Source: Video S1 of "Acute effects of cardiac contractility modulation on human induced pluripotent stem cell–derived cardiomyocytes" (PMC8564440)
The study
The authors build an in vitro human heart-cell model to test cardiac contractility modulation, a therapy that delivers non-excitatory electrical pulses during the refractory period. They measure contractility, calcium and action potentials in commercial cardiomyocytes (iCell Cardiomyocytes 2) derived from one healthy female donor's stem-cell line.

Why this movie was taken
It documents the culture format. About 15,000 cells are added to one roughly 1 µl Matrigel mattress (a flexible substrate) in a well of a 48-well glass-bottom plate, then kept 2–5 days before experiments. The view is a single greyscale, apparently transmitted-light, low-magnification panel with no evident fluorescent marker. No drug or electrical pulse is mentioned for this movie; whether the cells were paced is not stated. Frame interval, duration and scale are not given; the file has 20 frames, only about 4 of them distinct.

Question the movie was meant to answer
What does the cell layer look like in this format, and is there any movement in it, and where?

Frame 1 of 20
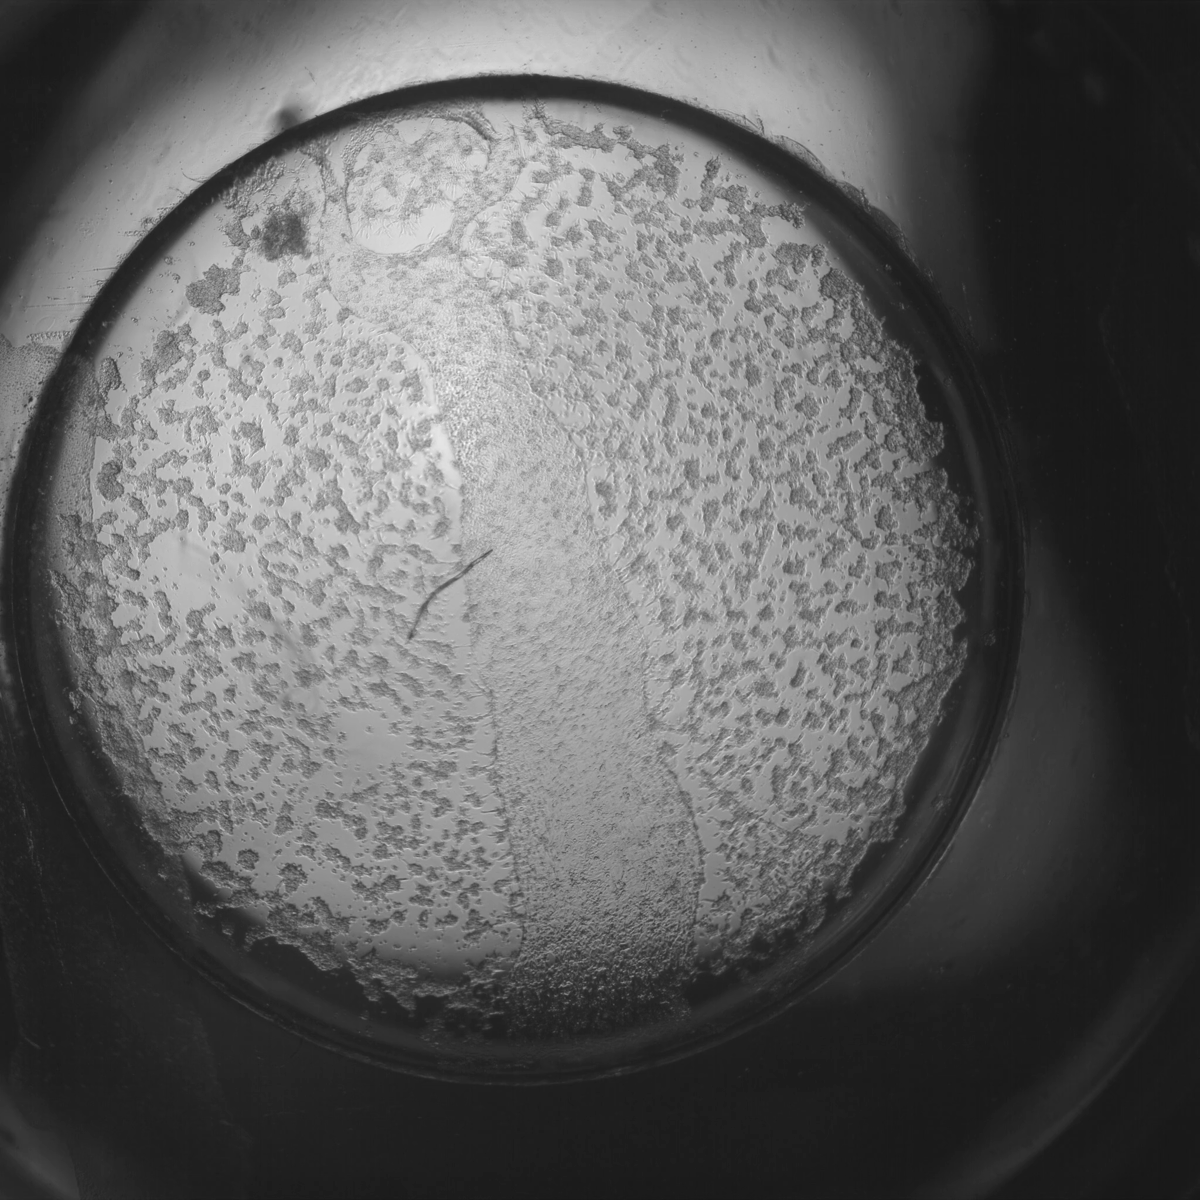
Human stem-cell-derived cardiomyocytes have sorted into two kinds of tissue in this well. A near-continuous, sharply bordered band, most likely the Matrigel mattress, crosses the glass bottom, while the cells around it have gathered into separate islands with bare gaps between. Matrigel supplies laminin and other matrix ligands that integrins can grip, so cells there probably spread and joined into a sheet. On less adhesive glass, cell-cell adhesion probably won out and pulled them into clumps, although uneven seeding could add to the pattern. Cells also crowd along the well's rim.

In such cardiomyocytes, each action potential normally opens L-type calcium channels, the sarcoplasmic reticulum releases more calcium, and calcium binding to troponin lets myosin pull on actin. Many fire spontaneously, and gap junctions carry excitation between touching cells. The soft mattress matters because it yields, letting cells shorten visibly where rigid glass would resist them. The wider study asks whether pulses delivered during the refractory period alter that calcium and force; this movie first asks where the preparation moves.

The band looks well populated and attached, with the continuity that coupled beating needs. One unlabelled still cannot show whether the cells are beating, or whether the islands are electrically joined to the band.

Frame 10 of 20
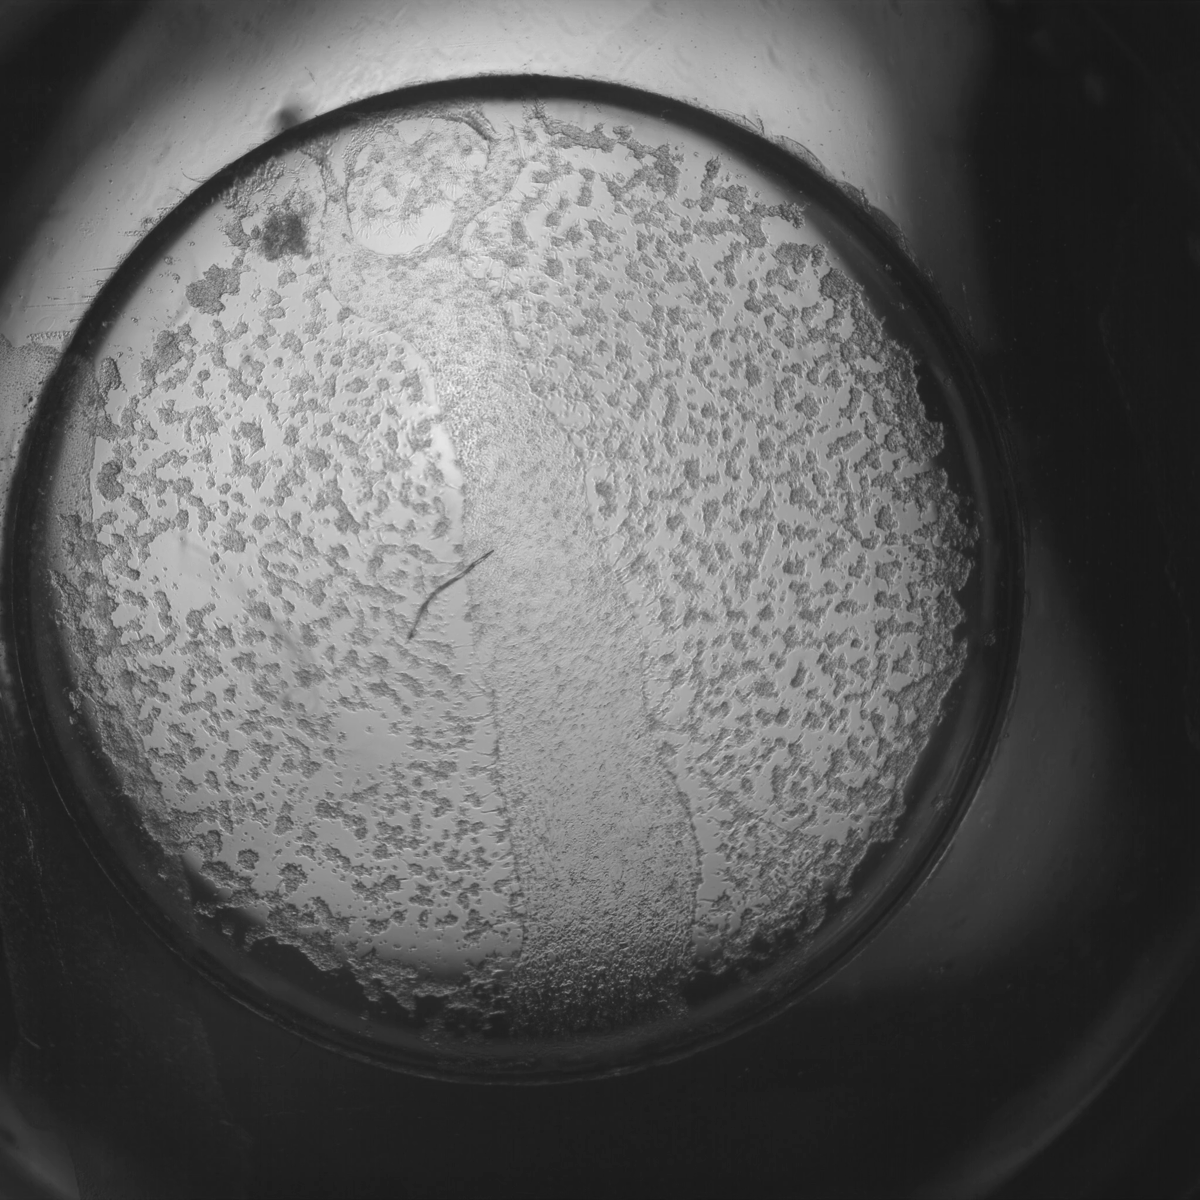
The cardiomyocyte sheet on the band has begun a beat. It lay at rest until about frame 8, then started to shorten, faintly at frame 9 and strongly by frame 10. Cells near both long borders move inward toward the band's midline, and cells at the crowded rim end move along the band toward its middle. The borders are drawn in with them, so the band is now about 2-3% narrower over much of its length.

Opposite movements on the two sides are what a shortening tissue produces; a stage shift, focus change or lighting flicker would not make them. Calcium entering the cells and released from the sarcoplasmic reticulum has presumably engaged cross-bridges through most of the sheet. Cells on the midline barely move, probably because neighbours pull on them equally from both sides, so their stillness does not mean they are relaxed. The narrow end starts weakly while the rest is already moving, a hint that activation or tension reaches it slightly later.

The islands show no resolvable movement. They may be silent, or pulling against glass, which is far stiffer than heart matrix (PMC10298477), so that their tension produces almost no shortening. Nothing migrates or detaches.

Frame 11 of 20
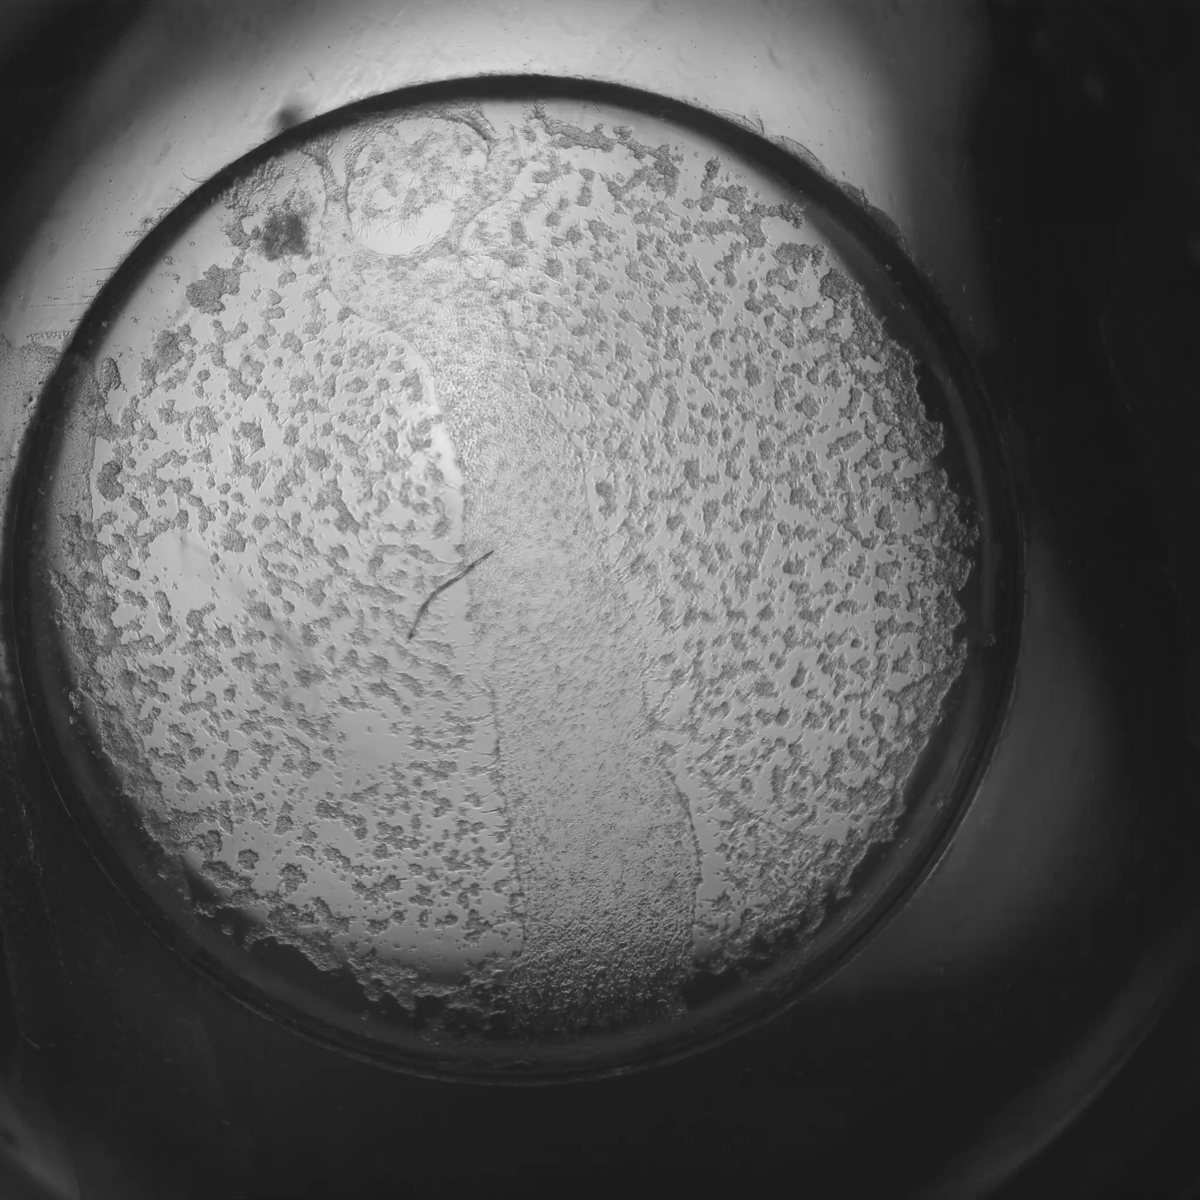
The sheet reaches its greatest shortening at this step. Cells continue in the directions they had already taken, inward from both borders and up from the crowded end, completing roughly the last quarter of the movement. The band is now about 2-4% narrower than at rest where it can be gauged, so this is late contraction, not diastole. Its regions reach this state together, within one frame. That fits cardiomyocytes excited almost simultaneously through gap junctions, although mechanical pulling by neighbours would also help to align them.

The largest excursions lie beside the borders, where the small displacements of many cells in series add up and the gel's free margin offers least resistance. A faint texture change over the whole well also occurs here; it does not displace the islands and is best read as a video refresh.

Along one side, thin strands cross the border and nearby islands are elongated toward the band. The strands' roots are dragged inward with the sheet, but the pull fades within roughly a tenth of the band's width, and the islands beyond stay put. The strands are therefore mechanically attached to the sheet and probably also anchored to the stiff surface outside. Whether they carry current to the islands remains unknown.

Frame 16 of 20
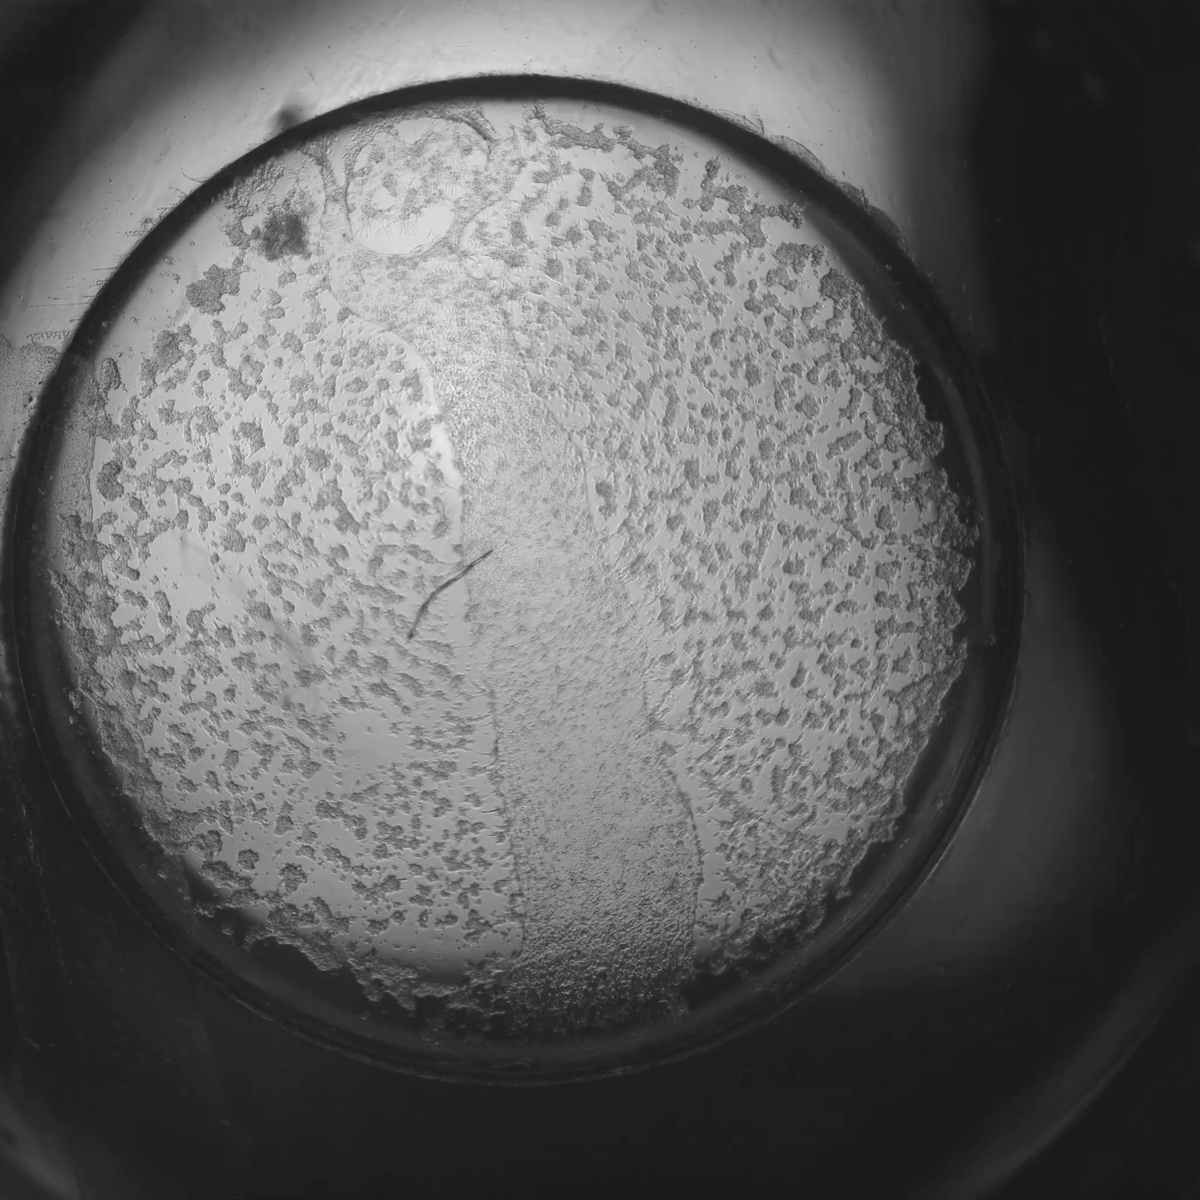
The cardiomyocyte sheet is relaxing. It held its full shortening until about frame 13, began to give way at frames 14-15, and has now returned more than halfway, with about 35-50% of the peak displacement left. Cells beside both borders travel back outward, the crowded end slides back toward the rim, and the borders widen with them. This reversal along the same paths is strong evidence for a beat; a drift or a one-way texture change would not retrace itself.

Relaxation at this stage probably follows SERCA returning calcium to the sarcoplasmic reticulum and sodium-calcium exchange removing some from the cell, so that cross-bridges detach. The stretched gel and neighbouring cells then recoil and pull the sheet out to its resting length. The crowded end keeps slightly more of its shortening than the middle, perhaps because thicker or denser tissue there relaxes later, but the difference is small.

No part of the band stays locked in contraction, which argues against contracture. The islands have stayed still throughout the contraction, plateau and this relaxation, so being merely between beats no longer explains them well if they share the band's rhythm; they are quiescent, uncoupled or held nearly isometric.

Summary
Human stem-cell-derived cardiomyocytes form a near-continuous sheet along a band, probably the Matrigel mattress, and separate islands on the surrounding surface. The sheet probably reflects integrin grip on matrix ligands; the islands, stronger cell-cell than cell-surface adhesion. The sheet performs one complete beat. It rests until about frame 8, starts shortening at frame 9, is strongly contracted by frame 10 and peaks at frame 11. It holds this until about frame 13, is more than half relaxed at frame 16 and is essentially back at rest by frames 17-18, staying there to frame 20.

Cells beside both long borders move toward the midline and those at the crowded rim end move toward the band's middle. The borders follow, narrowing the band by about 2-4%, then all retrace their paths. In such cells, action potentials admit calcium, sarcoplasmic reticulum release amplifies it and myosin pulls on actin; SERCA and sodium-calcium exchange then clear calcium, and the stretched gel helps restore length. The return to the starting form rules out lasting retraction or contracture. Real time is unknown because no frame interval is given.

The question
The movie answers the question. The layer is a well-populated band crossing the well, flanked by islands with bare gaps and crowded cells at the rim. There is movement, and it belongs to the band and the tissue continuous with it, including the ridges at its narrow end. It is strongest beside the borders and at the crowded end and least along the midline, where opposing pulls balance. Islands away from the band show no resolvable movement during the beat, although video compression could hide very small motion. The contrast fits a yielding mattress that turns tension into shortening and stiff glass that resists it, but the islands could also be silent. All regions peak within the same frame, so the sheet acts as one unit, probably through gap junctions. With one beat and no time scale, beat rate, speed and whether the cells were paced cannot be read.

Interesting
First, the narrow end moves proportionally less than the wide part at frame 9, yet both peak together. A travelling excitation, slower local shortening or compression hiding small early motion could explain this, and I am unsure which. In other such sheets excitation spread in one direction while contraction began at several sites (PMC7511828), so fast voltage or calcium imaging with tracking of the sheet would be needed.

Second, thin strands across the band's border are tugged at their roots during contraction, but the tug dies out within roughly a tenth of the band's width and the islands beyond do not follow. The strands are mechanically attached; electrical coupling is a guess. Islands have similar elongation on the two sides, but beside one stretch of border many point toward the band, perhaps along repeated tension. Troponin T, vimentin and connexin-43 staining, calcium imaging across the border, and growth with and without blebbistatin would test this.

Third, near the rim at the band's less crowded end, ridges enclose a rounded pocket, and these ridges move with the beat while most cells inside the pocket and the dense clump nearby hardly move. The ridges are therefore mechanically joined to beating tissue, and may contain cardiomyocytes on a fold or extension of the gel; a bubble may have shaped the hole. Labelled Matrigel, troponin staining and time-lapse from plating would distinguish these.

